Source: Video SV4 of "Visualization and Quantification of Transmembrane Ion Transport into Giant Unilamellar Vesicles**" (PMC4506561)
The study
The authors make cell-sized synthetic lipid vesicles (GUVs; POPC and cholesterol, 7:3; no living cells) with or without a small-molecule anion carrier, a bis(thioureido)decalin, in the membrane, and test by microscopy whether it exchanges external chloride for internal nitrate.

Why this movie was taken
It is one of a series with different carrier loadings (0, 0.01, 0.04 and 0.1 mol % of lipid). This one is probably 0.1 mol %, but no label confirms it. Green is lucigenin trapped inside the vesicles, excited at 488 nm; chloride quenches its emission. The membrane is not shown. Single-panel confocal time lapse, 150 frames. In these experiments NaCl is added by microsyringe 30-60 s after imaging starts, to about 50 mM outside. Series recordings were typically about 5 min; this file's frame interval is not given. No clock or scale bar; the preparation was designed to give vesicles of 10-40 µm.

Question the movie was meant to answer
Does lucigenin fluorescence inside the vesicles change after chloride is added outside, how fast, and is it alike in all vesicles?

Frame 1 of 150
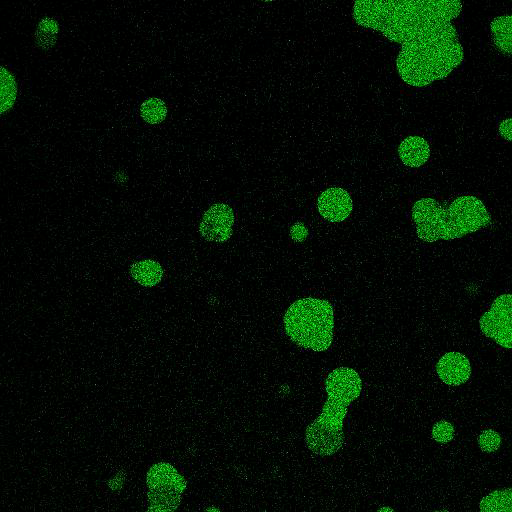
Each object is a giant unilamellar vesicle, a synthetic lipid bilayer enclosing a nitrate solution with lucigenin. A POPC/cholesterol membrane on its own lets chloride through very slowly. The carrier, if loaded here as presumed, should change that: its two thiourea groups bind an anion by hydrogen bonds, shield its charge and ferry it across the lipid. Because each chloride entering can be balanced by a nitrate leaving, the exchange can continue without building up a membrane voltage. Chloride quenches excited lucigenin by collision, while nitrate barely does, so falling fluorescence would report chloride arriving inside. The experiment is about to impose an inward chloride gradient by adding NaCl outside.

The vesicles are now in what is probably the pre-chloride baseline: they hold bright lucigenin throughout their lumens while the surroundings stay nearly dark, showing that the membranes retain the dye. Single vesicles are mostly round, but others form lobed clusters or a dumbbell, probably adhering vesicles or ones with excess membrane. The dumbbell's dimmer end may be a separate compartment, or lie partly outside the optical section; with the membrane unlabelled, I cannot tell. Since starting brightness differs, each vesicle is best compared with its own baseline.

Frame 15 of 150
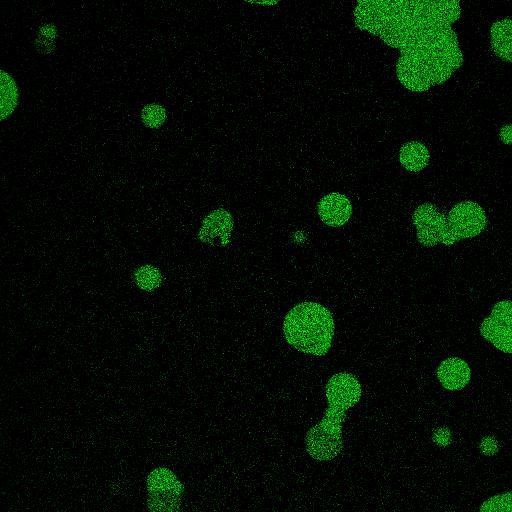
The vesicles still hold their lucigenin, and no clear, shared quenching has begun. The larger lumens stay at their starting brightness, so these frames give no firm evidence of chloride entry.

The selective losses probably come from a different height being sampled. One small vesicle loses about 40% of its light and the faintest ones almost vanish, while the big central vesicle keeps the same sectional area but becomes rounder, and the dumbbell's neck narrows. Small vesicles resting low would leave a rising optical section first. Osmotic shrinkage after salt addition should not fill out the central vesicle's flattened side, and faster chloride entry into small vesicles, although plausible from their high surface-to-volume ratio, would not explain the changed outlines. Nearly all the vesicles also shift together, mostly late in the interval, perhaps from stage drift or the syringe disturbing the chamber.

The dumbbell's dimmer end keeps its sharp boundary with the neck, which favours a separate compartment holding less dye.

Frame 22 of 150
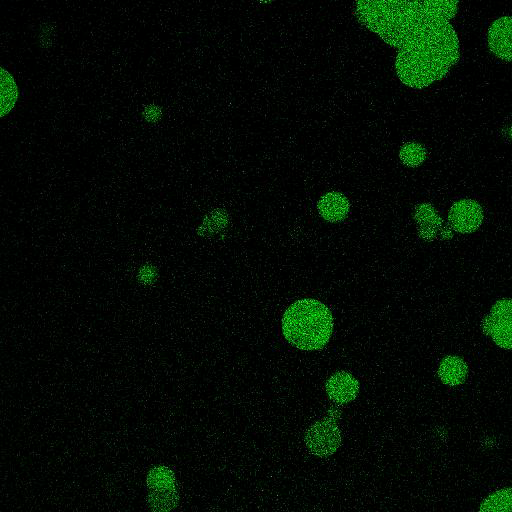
The vesicles still show no shared lucigenin quenching, so there is no firm sign of chloride entry yet: the large central vesicle stays about as bright, while small ones shrink in section, dim and in several cases almost vanish. This fits a section continuing to rise past the tops of low-lying vesicles. Midway, the dumbbell's neck fades, partly returns, then fades again, as a wavering focal height would produce; chloride driven in by a lasting gradient should not leave and re-enter so quickly. Some quenching in the smallest vesicles cannot be excluded.

The higher section also clarifies the architecture. The dumbbell resolves into two rounded lumens with only faint material between them, and the neighbouring lobed group into one round vesicle beside smaller ones. These are probably vesicles adhering near the chamber floor, with smaller ones wedged between, although a continuous neck below the section remains possible. The central vesicle's bulge disappears similarly, leaving a nearly circular outline.

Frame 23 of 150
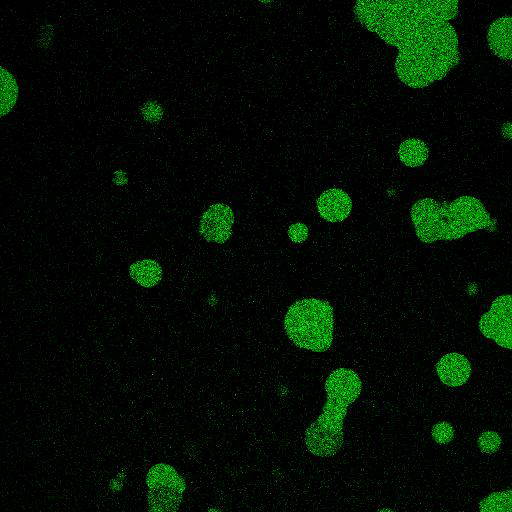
The vesicles have kept their lucigenin bright, so there is still no sign of chloride entry. In a single frame, small vesicles that had nearly vanished return as sharp, bright discs, and others appear between them. Carrier exchange down a lasting inward chloride gradient would not reverse so abruptly, so most of the earlier fading came from the optical section rising, and it has now dropped back toward the chamber floor. This makes the quenching I left open for the smallest vesicles unlikely, at least in those that recover.

The lower section also shows bright lumen filling the dumbbell's neck and the gaps in the lobed group, while the central vesicle regains its flattened side. Fusion at all these sites at once is improbable. My "faint material" in the neck was the top of a bright lumen, either continuous with the brighter end or a wedged vesicle with similar dye. The dimmer end keeps its sharp boundary, so dye is still not mixing across it.

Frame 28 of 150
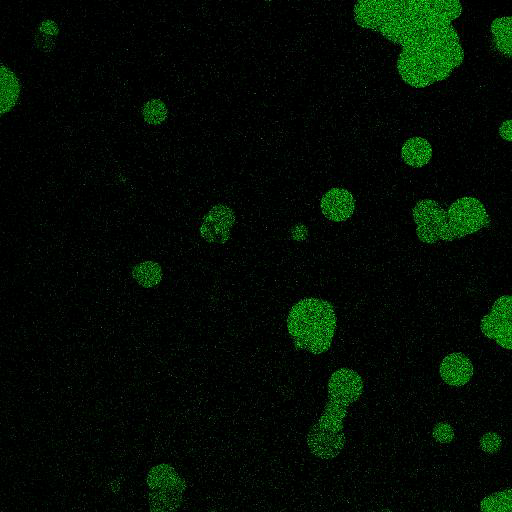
Chloride has probably begun to enter the vesicles, giving the first credible shared quenching of lucigenin. The larger lumens stay bright to about frame 25. The dumbbell and the pair at the lower edge then dim first, the isolated vesicles follow in frames 27 and 28, and the large cluster and a neighbouring edge vesicle have hardly begun. This order suggests that the added chloride reached the cluster's side of the field a few frames later, although the cluster's low surface-to-volume ratio would also make its dimming harder to see.

Isolated round vesicles keep nearly the same diameter as they fade, so a shift in optical section alone explains this poorly, unlike the earlier losses. Photobleaching should not begin so abruptly, and sharp outlines argue against vesicles bursting. A drop in illumination or collection would strike every vesicle in the same frame, so the staggered start speaks against it.

The section has also risen somewhat, since the faintest small vesicles fade before the shared dimming. One vesicle left of centre shows dark patches, already present at baseline, so it is probably several compartments packed or nested together.

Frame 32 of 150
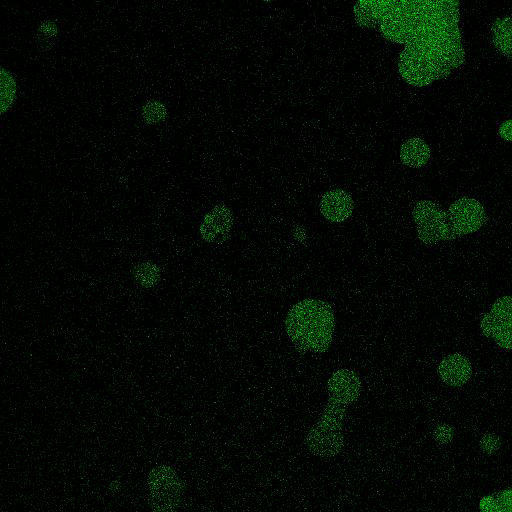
Chloride is very probably still entering the vesicles, because lucigenin dims further in nearly every lumen while the isolated round vesicles narrow by only a few percent; most now keep about 40% of their light. Each lumen fades throughout, without a dark rim advancing inward, as expected if crossing the membrane is the slow step and chloride then mixes quickly inside. The carrier probably sustains this by returning nitrate outward, though dimming alone cannot show that. Slow dye leakage is not excluded, since escaped dye would be diluted and quenched outside.

The vesicles do not respond alike. The large cluster's core keeps about 70% of its light while its outer lobes darken around it, so these are probably separate compartments. A small vesicle at the field's edge and a small compartment in the lower corner also stay bright, so surface-to-volume ratio alone may not set the rate; carrier content, local chloride or extra membranes may differ.

Quenching also reveals hidden walls. The dumbbell's neck now has a darker middle between two brighter parts, so it is probably made of wedged vesicles rather than one continuous lumen, and its base is still brighter than the dim end. In the patched vesicle, small compartments now outshine the main lumen.

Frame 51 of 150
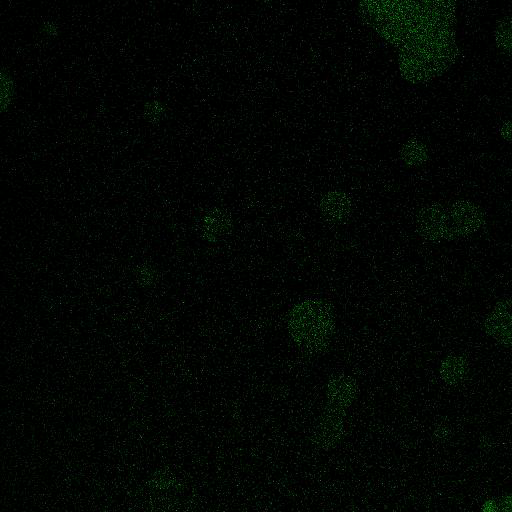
Chloride keeps entering nearly every vesicle, and its entry slows less than the fading light suggests. The isolated vesicles fall from about 40% to 13% of their starting light, mostly before frame 41. The inverse, F0/F, is proportional to internal chloride [PMC8172623]; above its starting value it still climbs about two-thirds as fast after frame 41 as before. The flattening therefore comes largely from saturating quenching, and equilibrium is not yet reached.

Size sets much of the pace. Among isolated vesicles the early rise in F0/F is roughly inversely proportional to diameter, as expected if similar membranes fill volumes through their surface, and the cluster's core is slowest among the large lumens. The small edge vesicle has now largely faded, so it was only late. The lower-corner compartment is the striking exception: it still keeps about half its light and is now the brightest object, so fewer carriers or more than one membrane may slow its filling.

The vesicles also narrow, by about 4% in the central one and 8-10% in smaller ones since frame 32. Water leaving toward the added salt probably contributes: in another recording of this series, some unquenched vesicles narrow and brighten, as if concentrating their dye. A section off the widest plane may exaggerate the loss in small vesicles.

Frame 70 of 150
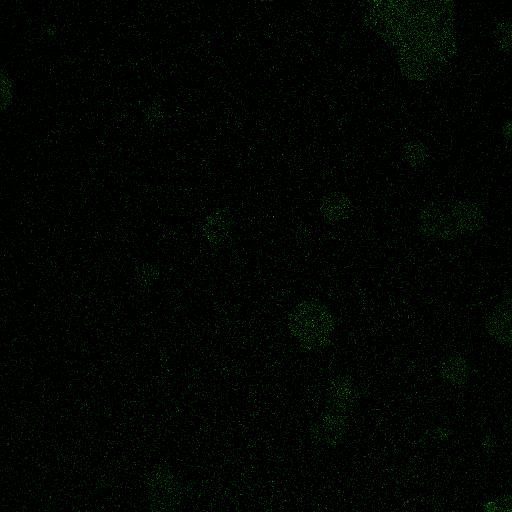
The vesicles lose little more light, yet chloride is probably still accumulating. Over these 19 frames F0/F shows internal chloride rising by roughly half in the isolated vesicles, the smaller of which are now levelling off. In the central vesicle it also rises by about half and has not levelled, and in the large cluster's core it nearly doubles. Small changes between neighbouring frames hide this, because a strongly quenched probe gives up little light for each further chloride.

The cluster's core now nearly matches the central vesicle's brightness. This catching up supports slower filling of a large volume rather than a chloride-impermeable compartment. The small lower-corner compartment is still the brightest object, having fallen from about half to a bit under a third of its starting light, so it too is permeable but slow.

The lumens keep recognisable outlines, and their narrowing has nearly stopped, so the vesicles have not burst and water loss, if that was the cause, is almost complete. A residual glow is expected even at equilibrium, because a finite chloride concentration quenches lucigenin incompletely. Photobleaching or dye leakage could add to so late a decline, but neither should spare the smaller vesicles while the core still fades.

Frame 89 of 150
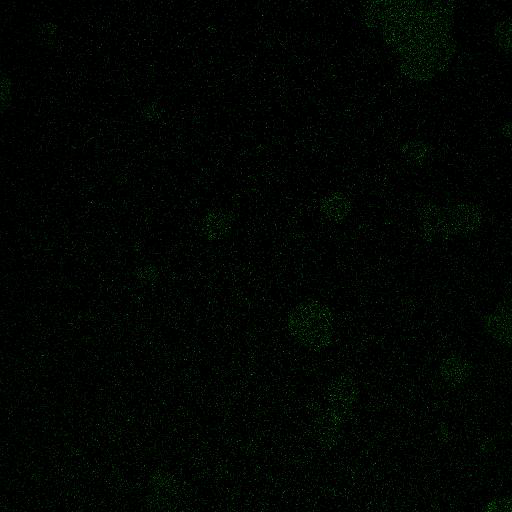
The smaller isolated vesicles have nearly settled: they keep a faint lucigenin glow that changes little more than the flicker between frames, so their chloride-nitrate exchange is probably at or near equilibrium. The larger volumes have not finished. The central vesicle and the large cluster's core both still dim slightly, and the core is now about as bright as the central vesicle. The small lower-corner compartment falls to about a fifth of its starting light and remains the brightest object.

The probe can say little about the remaining transport in any one frame. In water, lucigenin's chloride quenching constant is reported at a few hundred per molar, so roughly 20 mM chloride would already leave only about a tenth of the light, and a few millimolar more would remove just another percent or two of the starting signal. Slow bleaching or slight dye leakage could look similar, but should affect all vesicles rather than mainly the large and late ones.

The lumens remain distinguishable from the surroundings with nearly unchanged diameters, so the membranes still retain some dye and show no gross rupture. Ragged edges and passing gaps inside the faintest lumens come from the weak signal, not from remodelling.

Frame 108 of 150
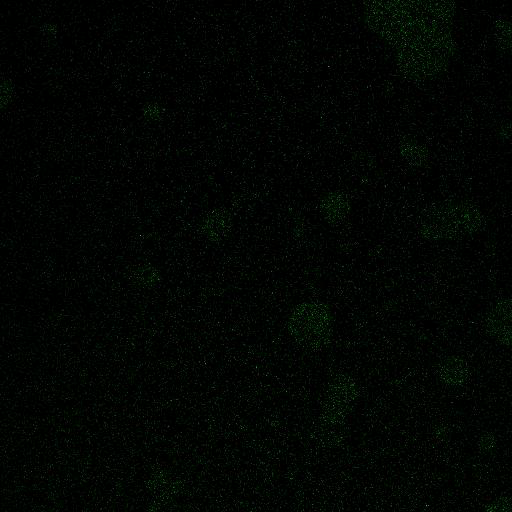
The isolated vesicles show no further quenching, so chloride-nitrate exchange in them is probably at equilibrium: the carrier would still shuttle anions both ways, with no net chloride gain. The slow compartments are still finishing. The large cluster's core loses a little more light, seen only when frames are averaged, and the small lower-corner compartment falls from about a fifth to a tenth of its starting light, closing on the rest. A decline confined to late compartments, while the others stay level, is better explained by continuing chloride entry than by bleaching.

Equilibrium depends on the chloride-to-nitrate ratios inside and outside rather than on vesicle size or carrier number, which would explain why vesicles that faded at different paces finish similarly dim.

The plateau also bears on the alternatives. Steady dye leakage or bleaching fast enough to cause the main decline should have kept draining the isolated lumens toward background, yet they stay above it at constant size. This favours chloride quenching as the main cause, although brief leaks that reseal could also end in a plateau, and slow losses could hide in so weak a signal.

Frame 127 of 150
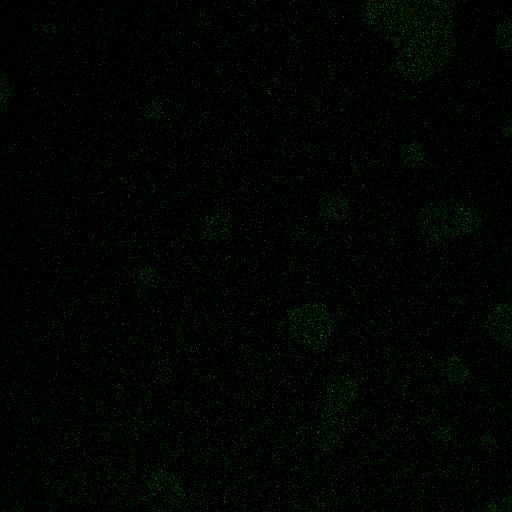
The vesicles are on their plateau, with the isolated lumens unchanged and the slow ones almost finished: averaged over many frames, the large cluster's core is only slightly dimmer than before, and the lower-corner compartment now matches its neighbours. Chloride-nitrate exchange is probably at or near equilibrium nearly everywhere.

The dumbbell keeps its difference. Single frames flicker, but its originally brighter end is brighter in nearly every one, and the dim end still has about two-thirds of that light, close to its share before chloride arrived. Both ends have therefore been quenched to a similar fraction while their dye stayed apart, as expected for separate compartments loaded with different amounts of lucigenin.

The central vesicle keeps its diameter during this stretch, which shows no rupture or continuing water loss, but cannot by itself prove one-for-one anion exchange.

The plateau says little about carrier activity, since equilibrium brightness should be similar for a fast or slow carrier. The earlier rise in F0/F holds the rate information, and only comparison with carrier-free vesicles could assign that rate to the carrier.

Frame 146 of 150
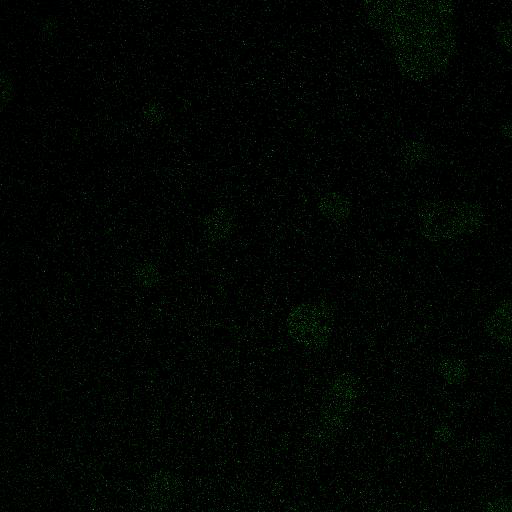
The vesicles stay on their plateau, with no recovery of lucigenin: the central vesicle and the other isolated ones differ only by flicker, and any last dimming of the large cluster's core is at the limit of what averaging can show. The lack of recovery fits chloride remaining inside near exchange equilibrium, although the quenched probe would miss small changes.

No vesicle in view has kept its early brightness, so this movie shows no vesicle fully resistant to quenching. The nearest to one is a small compartment within the patched vesicle left of centre. It began no brighter than the main lumen but now has about twice its light, so it has been quenched less, perhaps because chloride must cross two membranes to reach it. If the carrier is responsible, it has probably reached essentially all these membranes, and the different paces reflect volume, extra membranes, carrier content or when chloride arrived. Vesicles too faint to follow cannot be judged.

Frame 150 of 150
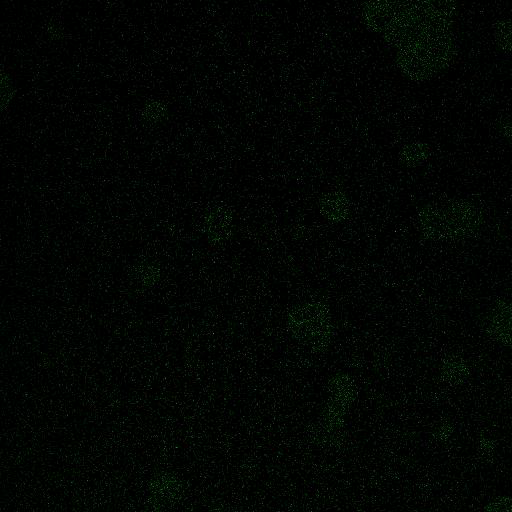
The vesicles end the movie on the same plateau: over these last frames the central vesicle, the isolated ones and the large cluster change only within flicker, with no recovery. Chloride-nitrate exchange is probably near equilibrium, with a little lucigenin still glowing inside intact compartments.

Taken together, nearly every vesicle that could be followed lost about 90% of its signal. The start was spread over two or three frames, and the pace varied more: large volumes, and a few small compartments, lagged. If the recording ran the typical 5 min, frames would be about 2 s apart. Onset would then fall near 54 s, within the expected NaCl addition, and most of the isolated vesicles' light would go within half a minute, although F0/F shows chloride still rising in them for about another minute. A bare POPC/cholesterol membrane should admit chloride far more slowly, so an active carrier is likely. In another recording of the series, of unlabelled loading, several vesicles stay fully bright for all 150 frames, so neither imaging nor salt alone must cause this loss. Identified carrier-free vesicles remain the decisive comparison.

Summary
Giant POPC/cholesterol vesicles hold lucigenin in a nitrate solution. The carrier, presumed but not confirmed here, should bind anions through its thioureas and swap external chloride for internal nitrate without building up voltage; related decalin bisthioureas do this in smaller vesicles [PMC5947650]. Chloride then quenches lucigenin by collision.

From frame 1 to about 25 the larger vesicles stayed bright. Small ones faded from about frame 10 and returned abruptly at frame 23, which fits a wandering optical section, not transport; two companion recordings show similar early disturbances, so salt addition may cause them. Shared dimming began at frames 26-27 and reached the large cluster's side of the field two to three frames later. Isolated vesicles lost about 80% of their light by frame 41. F0/F, which is proportional to internal chloride [PMC8172623], kept rising until about frame 70, so chloride entry lasted longer than the visible fading. The central vesicle and the large cluster's core finished later, about frames 90-120, and a small lower-corner compartment held half its light until about frame 52. Isolated vesicles also narrowed, by about 8% in the largest and 10-20% in smaller ones, mostly over frames 28-55. Water loss to the added salt probably contributes, but a section off the widest plane may exaggerate it. All followed vesicles ended near a tenth of their starting light, probably near exchange equilibrium.

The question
Lucigenin fluorescence clearly falls, to about 6-11% of its start, and then holds. In isolated vesicles half the light goes within about 4-6 frames of onset, and chloride levels off some 45 frames after it; at a presumed 2 s per frame these are roughly 10 s and 1.5 min, but the interval and the moment of NaCl addition are unknown. The vesicles are alike in direction and nearly in end point, but not in pace. Early rate falls roughly as one over diameter among isolated vesicles, as expected for entry across similar membranes, and a few small compartments are slower than size predicts. Chloride entry is the likeliest cause. Bleaching is unlikely to be the main one, because the plateau is steady and several vesicles in a companion recording stay bright for 150 frames. Attributing the entry to the carrier, rather than to leaks, needs identified carrier-free and lower-loading recordings.

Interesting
1. The large cluster's core quenched late (frames 28-120). The inverse scaling of rate with diameter in isolated vesicles makes a low surface-to-volume ratio a good explanation, though shielding by neighbouring vesicles and later chloride arrival could add to it. I am fairly sure of the lag, less of the cause. Comparing isolated and clustered vesicles of equal size would separate these.

2. Two small compartments defy the size rule: one in the lower corner still held about half its light at frame 51, and one inside the patched vesicle left of centre stayed about twice as bright as its main lumen to the end. They may be nested or multilamellar, so that chloride crosses more than one membrane, or they may hold less carrier. The lag is clear, the cause a guess. Membrane labelling, z-stacks and a fluorescent carrier analogue would test it.

3. The dumbbell and a pair at the field's lower edge contain bright and dim regions with sharp boundaries (frames 1 and 23). Both regions quench to a similar fraction and the dim one stays dimmer to frame 150, so they are probably adjoining compartments with different dye loads that do not mix. The dumbbell's neck also splits into parts as it fades (frames 28-36), suggesting wedged vesicles. I am fairly confident of separation, not of whether they adhere or are hemifused. Bleaching one compartment's dye or membrane label would tell.

